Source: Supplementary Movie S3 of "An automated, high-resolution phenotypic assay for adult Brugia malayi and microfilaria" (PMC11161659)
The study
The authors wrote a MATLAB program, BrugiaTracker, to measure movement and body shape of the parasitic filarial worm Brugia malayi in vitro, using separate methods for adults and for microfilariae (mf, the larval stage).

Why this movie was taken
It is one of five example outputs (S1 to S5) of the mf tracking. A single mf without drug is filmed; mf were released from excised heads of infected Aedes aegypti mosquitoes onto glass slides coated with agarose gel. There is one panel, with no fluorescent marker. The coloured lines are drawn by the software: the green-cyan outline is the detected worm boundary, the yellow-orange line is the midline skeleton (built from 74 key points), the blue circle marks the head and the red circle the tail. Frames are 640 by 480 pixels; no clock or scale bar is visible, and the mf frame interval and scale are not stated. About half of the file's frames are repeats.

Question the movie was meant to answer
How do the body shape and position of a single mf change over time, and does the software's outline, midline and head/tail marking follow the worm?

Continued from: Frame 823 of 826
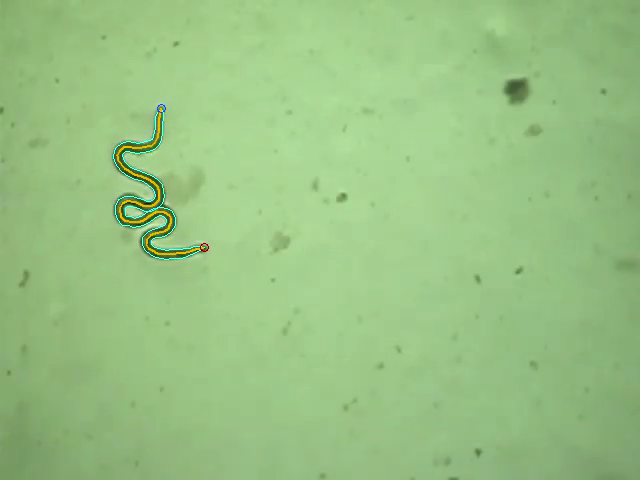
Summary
The larva moves by shortening longitudinal muscle on alternate sides, so that its pressurised body bends and pushes on the agarose. Times are frame numbers, since no clock is visible.

Up to about frame 95 the larva flexes and probes with its head, with little travel. From about 95 to 425 it mostly crawls forward: nearly all bends shift tailward along the animal, some new ones start at the head, and the tail slides through its last loops. Travel is uneven, with folding before 253 and around 305 followed by advance.

From about 425 to 541 it backs up and bunches, fastest before 455 and broken by a weak forward push until about 485; the tail soon stops. It extends again by 583 and crawls until about 670, the tail gaining about five body widths by 687. It then backs up until about 729, closing a midbody loop, and only begins to restart after 767.

Overall it moves about a third of a body length. Most of the head's advance comes before about 420; afterward the tail catches up with a front that gains no net ground.

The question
The movie answers this partly. The shape and position changes are clear: a hooked tail at frame 1, a broad anterior arc at 225, an extended body at 383, and tightly stacked bends at 823. Without interval or scale, speed and bending rate cannot be given in real units.

The tracking largely follows the worm. Head and tail labels never swap, even through fast head swings, and the midline traces the closed loop without a shortcut (717–823). Weaknesses are tail clipping (11–71, about 5% of length lost), a corner cut (121), an outline notch (225), and a midline that reads about 5% shorter when the body is bunched than when extended, which may be partly real. Which end is truly the head rests on the labels, because anatomy is not resolved here. So does the stage: in other work infected mosquito heads yield third-stage larvae [PMC7789620]. This body, at most about 36 times longer than wide, is stouter than third-stage larvae recovered from jirds (about 70 times) [PMC4544663], so it does not look like one.

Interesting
1. Some head bends persist and move tailward (253–289, 583–667), while others vanish at the tip (61–95, 411–455). The head may bend semi-independently, with a separate step recruiting the body; in C. elegans, removing premotor interneurons stops head bends from propagating [PMC5780044]. I am confident of the pattern but unsure of the cause. Test: map curvature along the midline in many larvae, then image muscle calcium if reporters become feasible.

2. The larva backs up twice (about 425–541 and 670–729) while the tail tip barely retreats. The body slides back through its bends as far as the rear, so the reversal is not confined to the front; the length is absorbed by the last bend, a straighter tail and a shorter tracked body. Rear friction or real shortening could explain this, with low confidence in either. Test: vary agarose stiffness and fluid depth, and measure length by an independent method.

3. Grip shifts between front and rear bends, and slip often accompanies stalls. Tight bends may anchor thrust, but how much each contributes is uncertain. Test: track local slip against beads in the agarose, and compare larvae with cholinergic or GABA-pathway drugs.

